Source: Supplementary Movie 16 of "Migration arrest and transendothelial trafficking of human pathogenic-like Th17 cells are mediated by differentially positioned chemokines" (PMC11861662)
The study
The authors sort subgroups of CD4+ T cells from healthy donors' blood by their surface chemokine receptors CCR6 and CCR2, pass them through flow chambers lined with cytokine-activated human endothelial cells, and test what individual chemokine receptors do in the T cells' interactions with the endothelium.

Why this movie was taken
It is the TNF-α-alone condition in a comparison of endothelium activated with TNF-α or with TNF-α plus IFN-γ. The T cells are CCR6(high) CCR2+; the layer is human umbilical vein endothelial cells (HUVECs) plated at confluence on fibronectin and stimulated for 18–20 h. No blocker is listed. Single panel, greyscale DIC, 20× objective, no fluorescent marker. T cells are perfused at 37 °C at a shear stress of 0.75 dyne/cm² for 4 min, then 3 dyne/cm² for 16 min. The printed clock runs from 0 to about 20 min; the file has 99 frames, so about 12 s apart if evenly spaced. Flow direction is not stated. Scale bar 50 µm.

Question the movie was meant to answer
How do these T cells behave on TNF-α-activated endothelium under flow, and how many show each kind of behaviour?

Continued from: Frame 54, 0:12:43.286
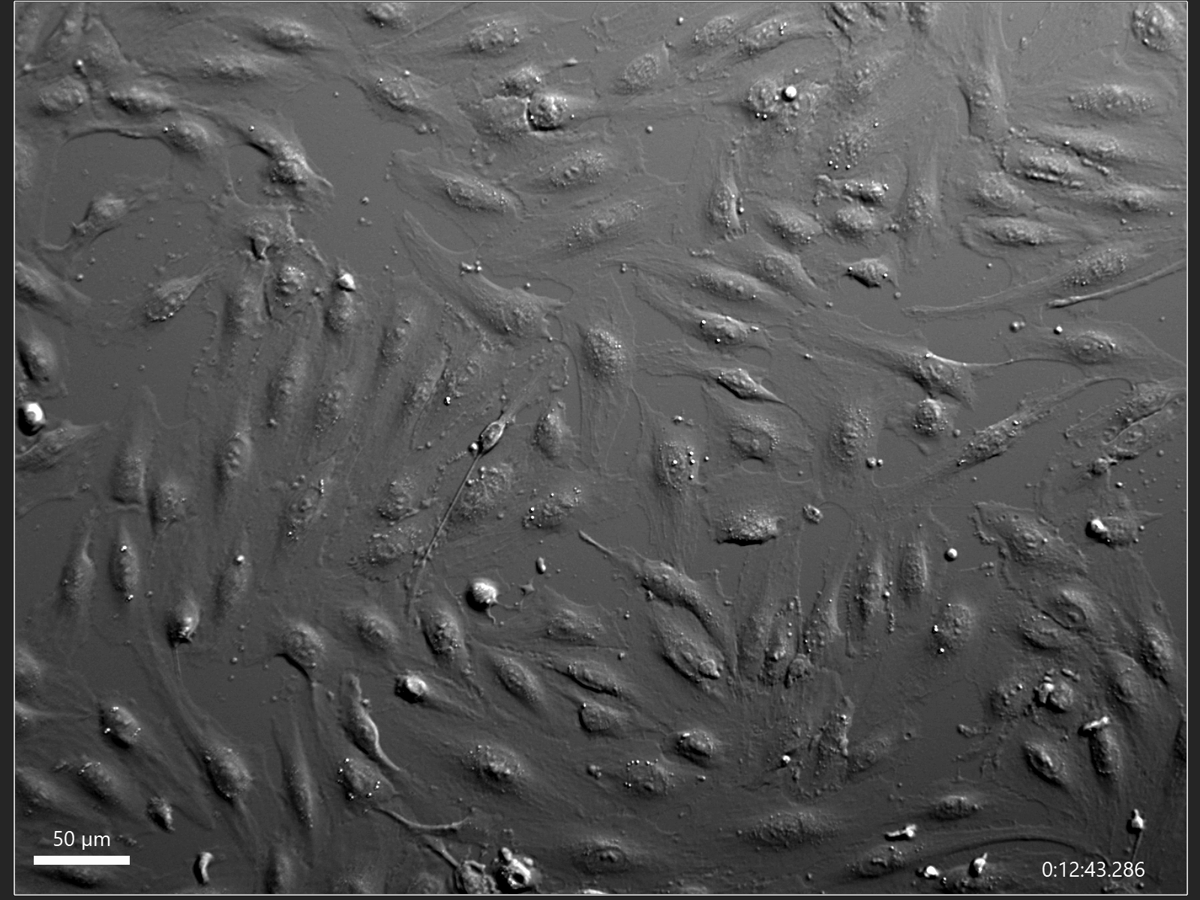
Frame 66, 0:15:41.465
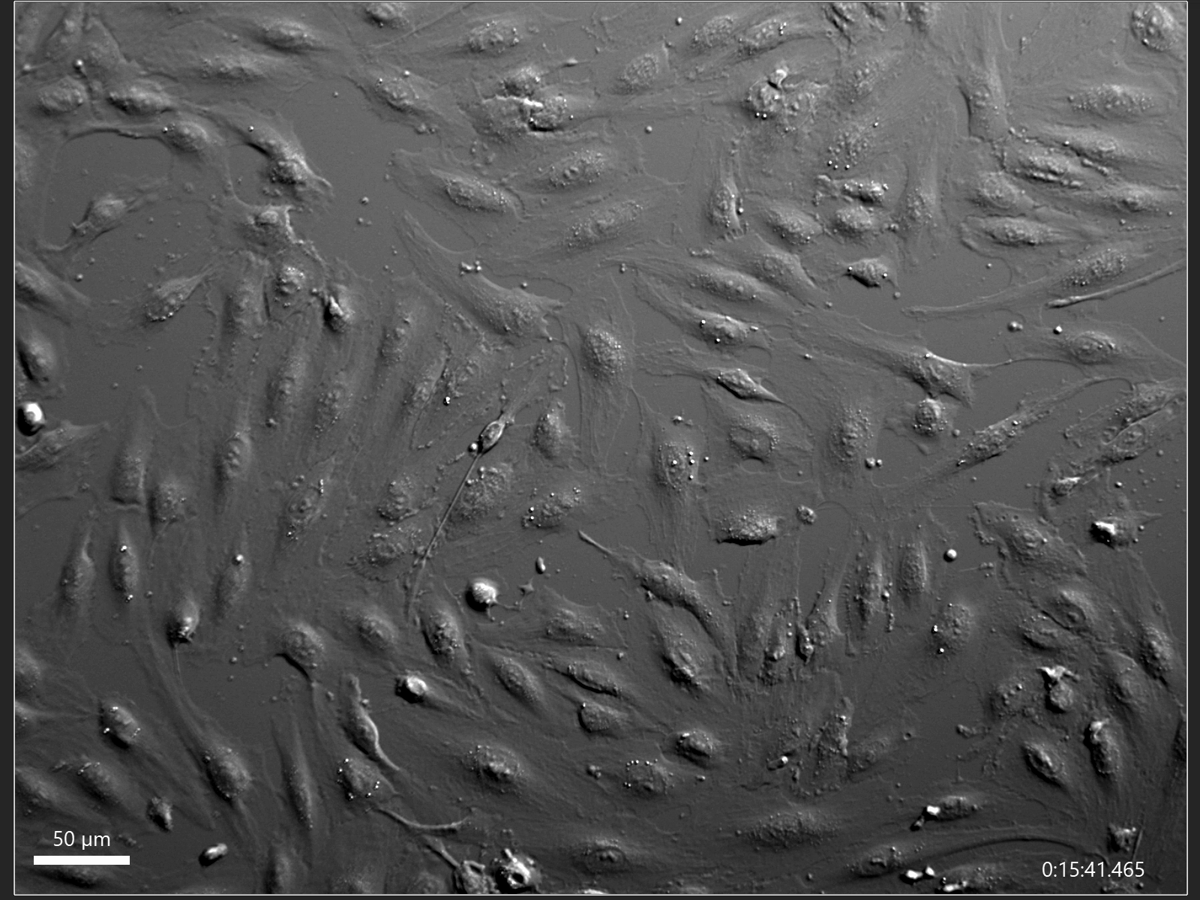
The last round T cell polarises, and several T cells move at low relief under 3 dyne/cm², so the field mixes crawling with probable crossing. The cell near the upper edge, round since 1:38, shrinks by about 13:12, turns irregular at 13:42 and is grey by 14:12. One beside the upper aligned group flattens onto an endothelial nucleus and is largely grey at about 14:42, though a bright strip soon returns. A crawler in the lower corner dims by 15:41. One at the tip of a nucleus in the side cluster only dims partly. Only the first two are reasonable new candidates, and both are recent.

Three older low cells keep moving. One passes from the near margin to the far side of its endothelial cell's nucleus, about 16 µm. One travels about 26 µm among the elongated HUVECs as a grey body with a bright streak. One moves about 14 µm among the aligned HUVECs, narrowing between their granules. In the upper cluster, the lump in the perinuclear dome reaches the border with the next endothelial cell by 15:41. Sustained low-profile migration fits movement beneath the endothelium, though flattened crawling on top is not excluded.

Near the lower edge, bright T cells still crawl and reshape. The fixed round bodies that remain were present before any T cell arrived, so every T cell that settled has now polarised. No new capture is evident.

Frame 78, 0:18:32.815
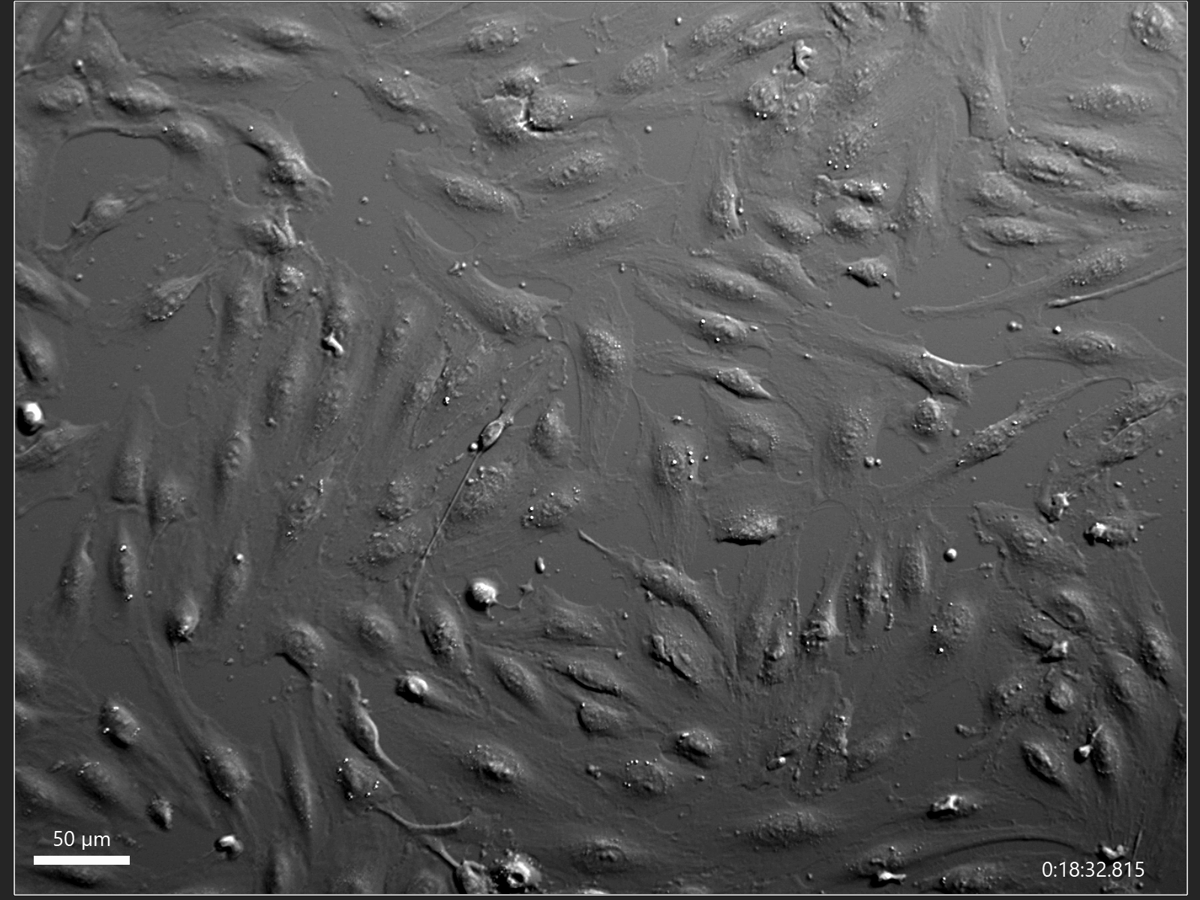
Several T cells counted as probable crossers regain bright relief, so the apparent shift toward crossing is at least partly reversible. Among the elongated HUVECs, a low T cell near an endothelial tip becomes a bright rod by 16:38–17:07, then shortens. Another beside the upper aligned group moves about 17 µm and reappears as a compact bright body, and one near the upper edge brightens while moving a similar distance. They may be emerging from under endothelial margins, or may have only flattened on top. My earlier reading of these three as crossing is therefore weakened. In another DIC study, 11 of 40 T cells attempting to cross withdrew protrusions from beneath the endothelium (PMC5810271), so probing and retreat is plausible.

Other cells stay low for much longer. The one that left the HUVEC tips creeps about 13 µm along another endothelial nucleus, and the one in the upper cluster has passed the border and deforms the neighbouring endothelial cell. Two more low cells raise a bright ridge for a time, one beneath or beside a lifted endothelial edge. At the side, a bright T cell now shows a broad grey extension, possibly a partial crossing.

Near the lower edge, two crawlers move about 10 and 16 µm in opposite directions, so active traction persists at 3 dyne/cm², and a third crawls out of view. The ragged debris lodged since 6:12 is swept away by 15:56. No new capture is evident.

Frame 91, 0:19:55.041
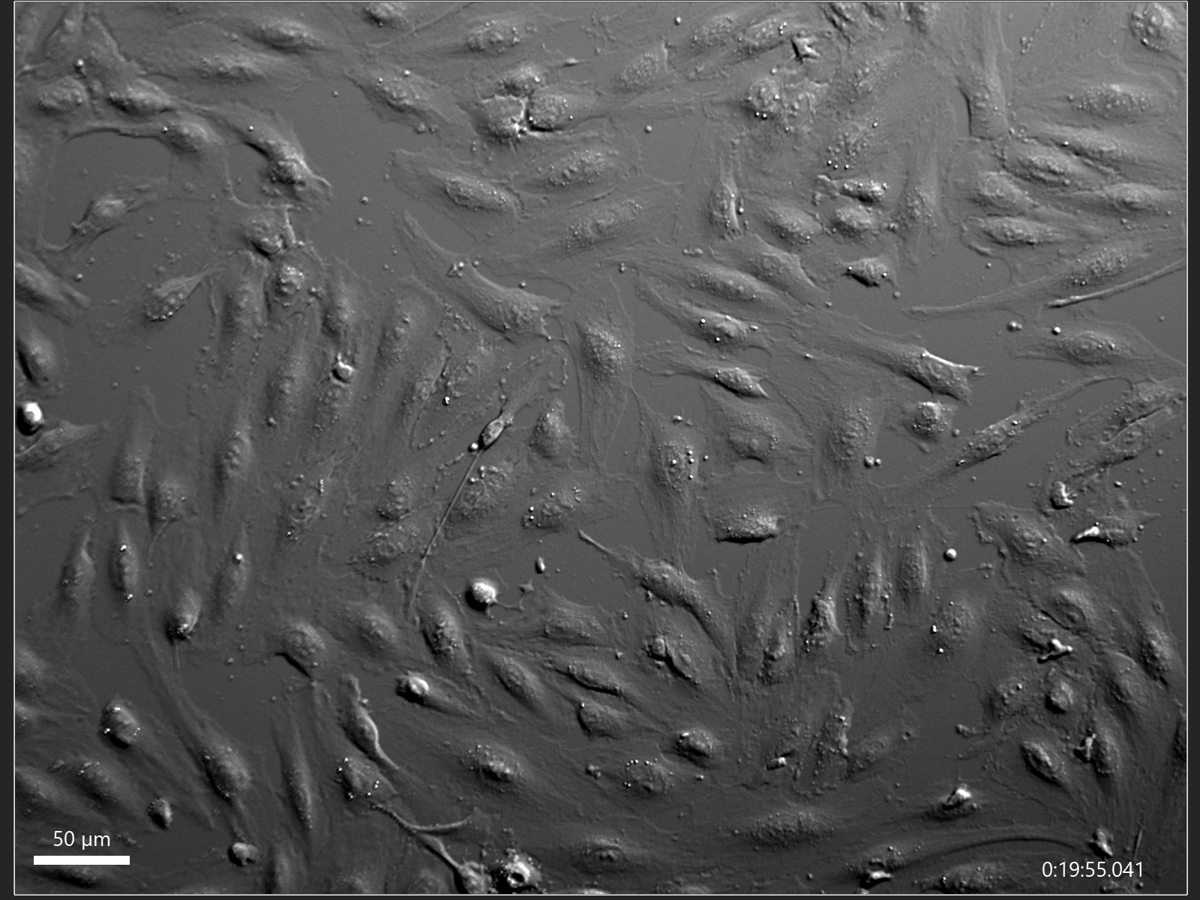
The attached T cells keep switching between shapes and heights as the 3 dyne/cm² period ends, rather than settling into one state. The T cell beside the upper aligned group, recently a bright rod, moves about 13 µm along its endothelial cell and becomes a rounder body that is still partly bright. Another beside an endothelial nucleus in the side cluster loses most of its bright relief by 19:51, and a small one near the lower edge shifts several micrometres and dims. Each remains in view, so flattening or early crossing fits better than detachment, but recent reversals mean none should yet be counted as crossed.

Nearby T cells stretch into a tapered spindle, branch or round up almost in place, consistent with actin protrusion and retraction on integrin anchors. The clock shows much closer sampling after 19:51: attached cells hold still over these three seconds and none rolls past, so firm adhesion dominates. Passing bodies have been absent ever since the shear step, so their absence now says nothing new about capture. The fixed round bodies that remain date from before perfusion and are not arrested T cells.

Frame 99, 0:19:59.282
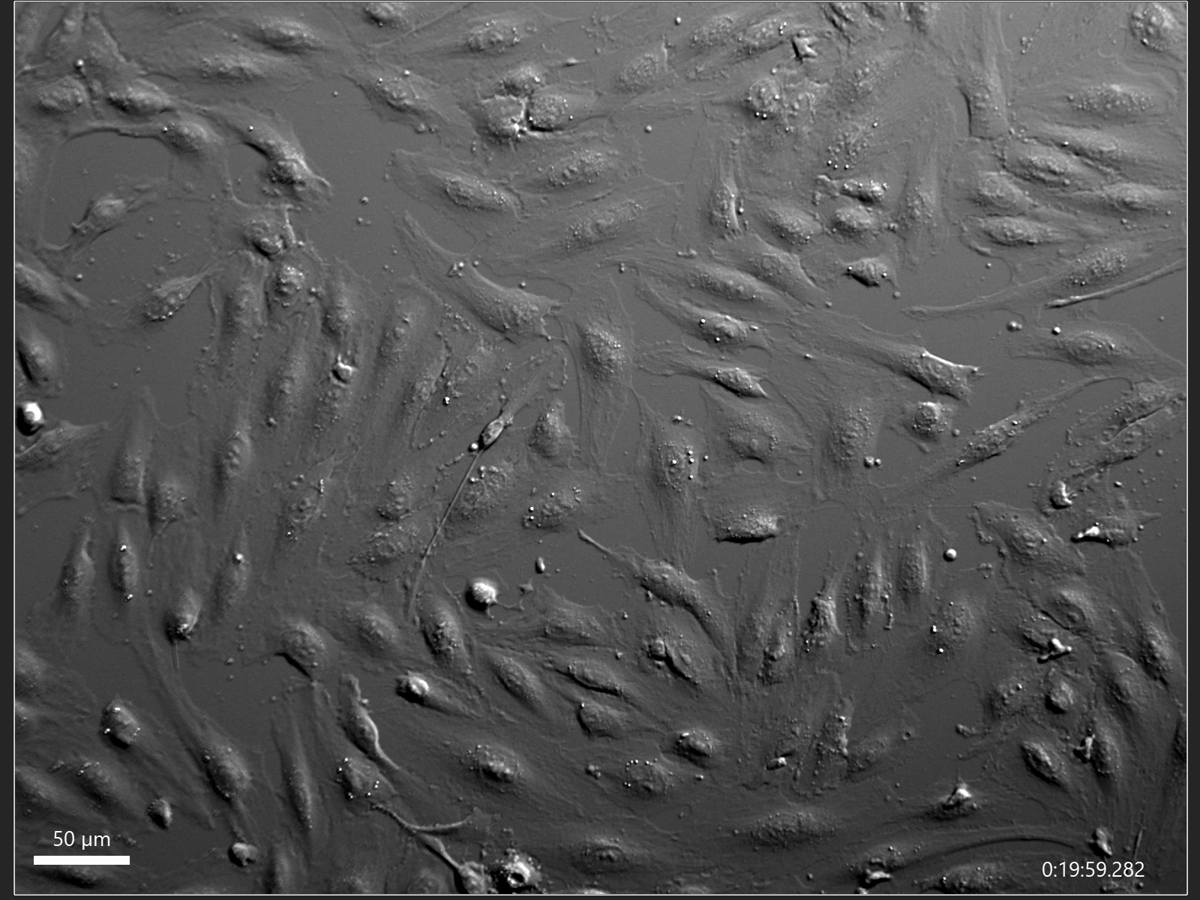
The attached T cells remain firmly held to the end of the 3 dyne/cm² period, with no visible rolling, detachment, new arrival or change in relief over these 4 s. Even slow rolling, at a few µm per second, should have shown as a shift of about a cell diameter, so the remaining cells are probably held by integrins. Stillness this brief does not mean crawling has stopped: at the roughly 4–12 µm/min seen earlier, a T cell would advance less than 1 µm. The irregular, branched cells at the side and near the lower edge keep the shapes of crawlers.

The absence of passing cells adds little to my earlier remark that capture has ceased, because too few cells may be arriving to test it. Overall, the movie supports capture at low shear, an abrupt end to new contacts at the step without loss of settled cells, then sustained crawling by every one of them; crossing remains probable for a few low, grey cells, but their number is uncertain.

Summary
T cells flowing over TNF-α-activated HUVECs are caught, held and then move over the layer by their own motility. At 0.75 dyne/cm² the first is held by 0:14. About five other bodies per frame pass or touch briefly, while settled cells begin to polarise, many within tens of seconds, leaving fourteen held by 4:00. The step to 3 dyne/cm² ends these brief contacts at once but removes none of the fourteen. They crawl at up to about 12 µm/min in differing directions, some steadily against the probable flow, so drag alone cannot explain it. From 4:59 onward at least seven lose their bright relief without leaving, consistent with spreading or crossing, and three of these clearly regain it by 18:32. No settled cell is seen to detach.

From other work, selectins or α4 integrins support tethering, chemokine signals activate integrins, and actin drives crawling and crossing. The movie shows the behaviours, not these molecules.

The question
The movie answers this partly. Arrest and shear resistance are clear: fourteen of fourteen settled cells survive the step (4:00 against 4:29). All fourteen polarise and move; one later crawls out of view and another crawls in. Rolling is poorly resolved because 14–15 s sampling cannot separate it from brief tethering or passing. The end of capture after 4:15 may reflect delivery rather than adhesion.

Crossing is the weakest count. Four T cells stay mostly low for many minutes (from 4:59, about 7:55, 8:52 and about 12:00), two of them with brief bright ridges. The one at 8:52 is the most convincing: it vanishes into an endothelial margin, then a lump moves through that cell's perinuclear dome. Three others reverse. None is proven. One field without the TNF-α plus IFN-γ condition cannot show how the stimuli differ.

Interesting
1. Low relief reverses. T cells may probe beneath endothelial margins and withdraw, as 11 of 40 did at endothelial focal adhesions in another study (PMC5810271), or merely flatten on top. I am confident of the reversal but not its cause. Interference reflection or confocal imaging with an LFA-1 or PECAM-1 blocker would test it.

2. Two T cells stay round and almost fixed for about 10 and 12 min after capture, then polarise at about 11:44 and 13:42 and crawl away. Arrest and polarisation may need separate signals, perhaps a delayed local chemokine cue. I am confident of the timing. Calcium imaging with CCR6, CCR2 or pertussis toxin blockade could test the cause.

3. Two neighbours near the lower edge hold opposite courses: one advances about 80 µm against the probable flow over 18 min, the other about 75 µm with it over 15 min. Upstream crawling on HUVECs needs LFA-1 and ICAM-1 (PMC6527389), so the pair may differ in integrin use. The paths are clear but the flow direction is inferred. Blocking LFA-1 or α4 integrin would test this.

